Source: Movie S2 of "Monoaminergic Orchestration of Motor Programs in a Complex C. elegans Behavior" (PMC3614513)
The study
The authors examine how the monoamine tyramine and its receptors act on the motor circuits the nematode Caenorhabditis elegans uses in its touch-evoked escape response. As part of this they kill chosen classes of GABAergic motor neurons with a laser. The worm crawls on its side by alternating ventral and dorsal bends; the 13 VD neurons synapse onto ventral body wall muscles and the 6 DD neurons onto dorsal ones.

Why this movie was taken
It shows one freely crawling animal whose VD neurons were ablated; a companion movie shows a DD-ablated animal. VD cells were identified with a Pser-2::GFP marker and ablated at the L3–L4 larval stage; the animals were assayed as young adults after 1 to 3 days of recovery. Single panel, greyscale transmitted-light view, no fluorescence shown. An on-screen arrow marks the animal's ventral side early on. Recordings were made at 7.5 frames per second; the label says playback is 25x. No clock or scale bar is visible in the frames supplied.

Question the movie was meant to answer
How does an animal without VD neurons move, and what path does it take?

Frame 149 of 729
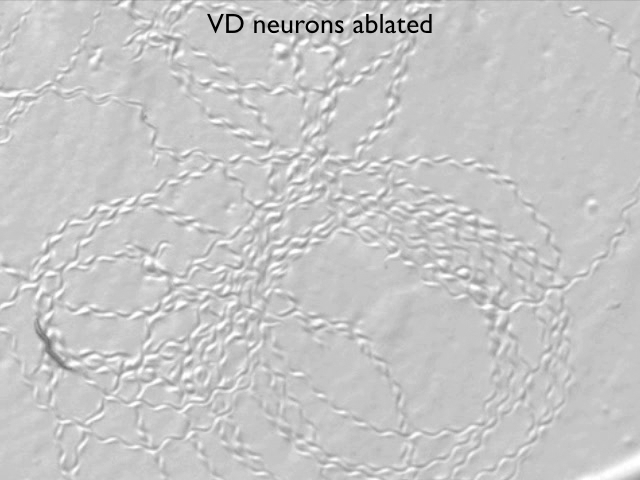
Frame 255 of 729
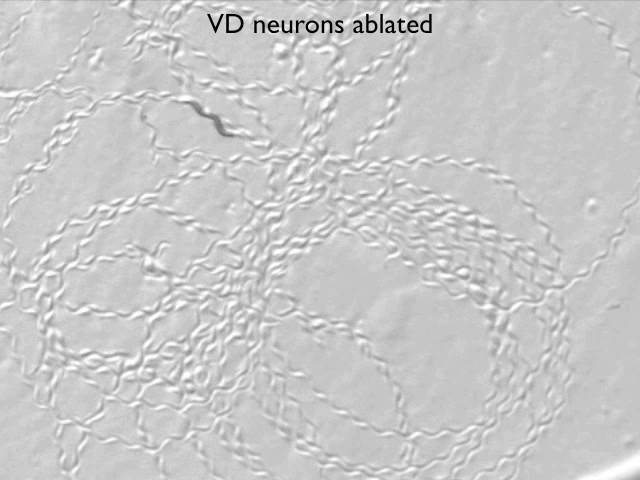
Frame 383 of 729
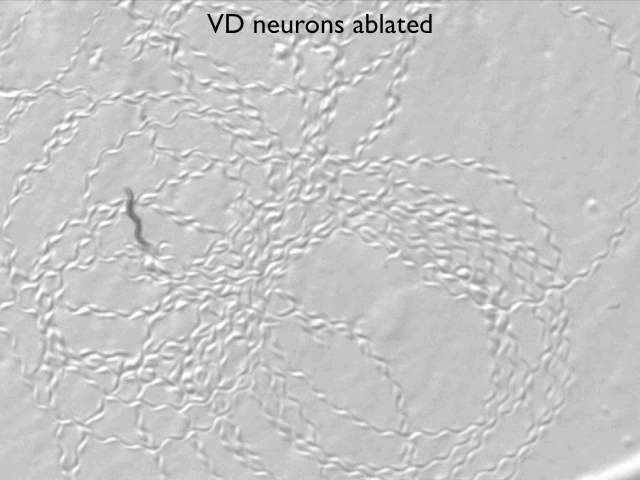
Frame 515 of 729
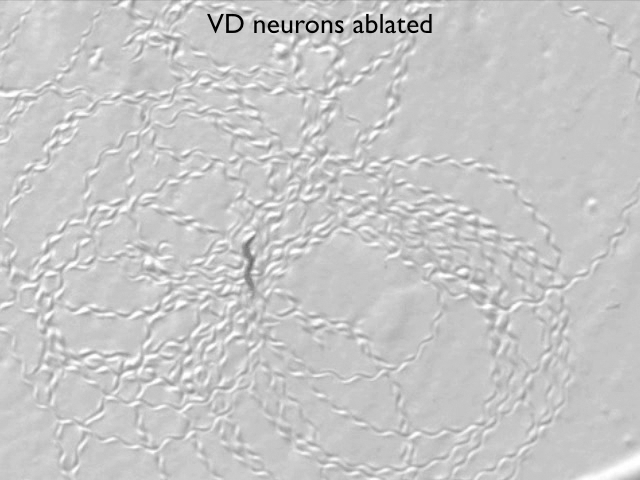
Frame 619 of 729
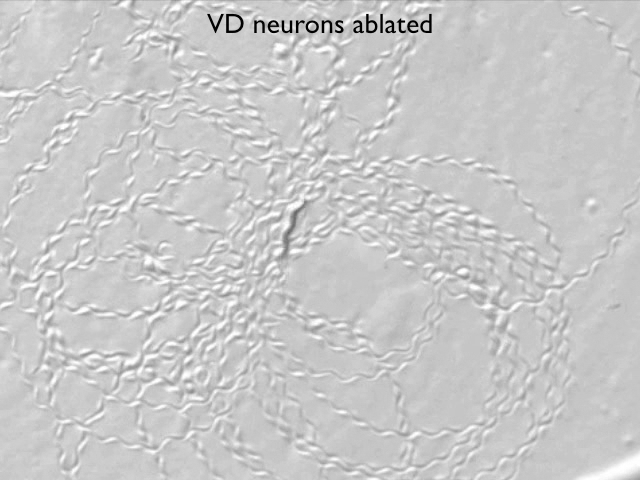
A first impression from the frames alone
A lesion of body motor neurons steers a path that the nose appears to set. Frames: the worm turns right for about five circuits, and the body mostly follows the groove begun by the nose with little slip, including when it leaves old grooves near 651 and 729. Established: VD cells serve ventral body wall muscle along the trunk, while head muscles have other motor neurons, including GABAergic RMEs. If the path is set at the head and the trunk only follows, a uniform trunk imbalance should not bend the track so strongly. Inference: either the most anterior VD cells acting on neck muscle cause most of the turning, or trunk posture biases head bending through proprioceptive feedback. The background does not explain this link.

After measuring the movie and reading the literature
Trunk follows nose while a VD-ablated worm circles
One worm whose VD inhibitory motor neurons were killed crawls in circles toward its belly while its trunk stays within two percent of body length of where the body in front lay a moment before, but this cannot show whether the bias starts in the neck or the trunk.

The deciding tests, ablating only front or only rear VD cells and filming a mock-ablated control, are not in these movies, so the cause remains untested.

A worm crawls by passing bends backward from the head. VD neurons relax ventral muscle along the trunk; without them this one animal circles toward its belly. The first reader asked how a trunk lesion can steer a path the nose appears to lay down.

The observation holds. From frame 225 to 700 the animal makes 4.5 clockwise turns of radius 1.36 body lengths, ventral side inward; the earlier arc brings this to about five. A short reversal was left out. The trunk lay within 2 % of a body length of the midline one sample earlier in 179 of 179 pairs, and within 1 % in 157, with no inward drift. Over twice the interval 157 of 164 stayed within 2 %. The front quarter could not be tested. Departures from old grooves near frames 651 and 729 look the same by eye.

The interpretation cannot be decided. The ventral offset is roughly equal from neck to tail, but the nose value differs between two segmentations, and one stricter selection shows a front excess. With so little slip, geometry alone makes the offset nearly equal everywhere. The puzzle is partly overstated, since the path offset is about a quarter or less of bend depth near the head, though about half of it in the trunk (inference). The simplest account is slightly deeper ventral bends wherever VD cells reach, neck included, carried backward. A purely anterior source and feedback to the head remain open.

The paper reports the circling and deeper ventral bends. Its optogenetic kymographs show cord illumination of DD neurons giving a bend that starts anteriorly and travels back, which goes some way to answering the puzzle for that class. Fig. S5 concerns omega turns only. No slip or head-versus-trunk measurement after ablation was found. A later study found that activating AS cord neurons makes worms circle through biased head bending, so the kind of link is known.

The DD-ablated animal speaks against a general rule. Only 46 of 142 pairs lay within 1 %, and its dorsal offset rises from near zero at the head to 1.3 at the tail. It is one animal, on a shallower-marked plate with selected runs: a lead only.

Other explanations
(1) Only the most anterior VD cells set the path: about 0.22. Neck offset is present and a check shows a front excess; the nose bin is not reliably biased. Needs local ablation.
(2) Trunk posture biases the head by feedback: about 0.13. Mid-body inhibition can entrain head rhythm (PMC5780042), but that is frequency, not dorsoventral offset. Untested here.
(3) Trunk imbalance turns the body by side slip: about 0.05 for S2 (inward in 87 of 179 pairs). More plausible for S1, where error is about 1.5-6 times larger by bin.
(4) Grooves steer the worm: about 0.03. It circles over unmarked agar and the circles shift.
(5) Off-target loss of head neurons: about 0.02. Pser-2 also labels head cells; the authors confirmed ablation by absent GFP, which does not itself exclude collateral damage.

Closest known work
Nearest: PMC6173582 (opened, passages). Activating AS cord motor neurons makes worms circle 'due to a bias of head bending towards the dorsal side', with a mild bend increase along the body. Same: an asymmetric cord motor class steers through head bending. Differs: AS excitation, dorsal, acute. Left as new: only the slip and offset measurements after D-neuron ablation, one animal per class.
PMC5780042 (opened, passages): mid-body inhibition entrains head bending; rhythm, not steering.
PMC6010301 (opened, passages): TRP-1/TRP-2 loss or SMDD ablation gives ventral circling; head neurons.
PMC6062986 (opened, passages): SER-2 in RME head neurons and omega turns; not VD circling.
PMC7986531 (opened, passages): D-neuron inhibition and undulation speed; no path bias in the passages read.

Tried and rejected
First segmentation merged worm and fresh trail; replaced. Raw winding of 5.96 turns rejected because a reversal adds a false turn. The S2 front excess is reported but not relied on: it comes mostly from the first half, and dark-only masks do not uphold it at the nose. The S1 gradient survived both segmentations and both halves. S1 after frame 960 excluded for compression blocks. S2 frames 701-729 not reliably segmented; frame 729 judged by eye.

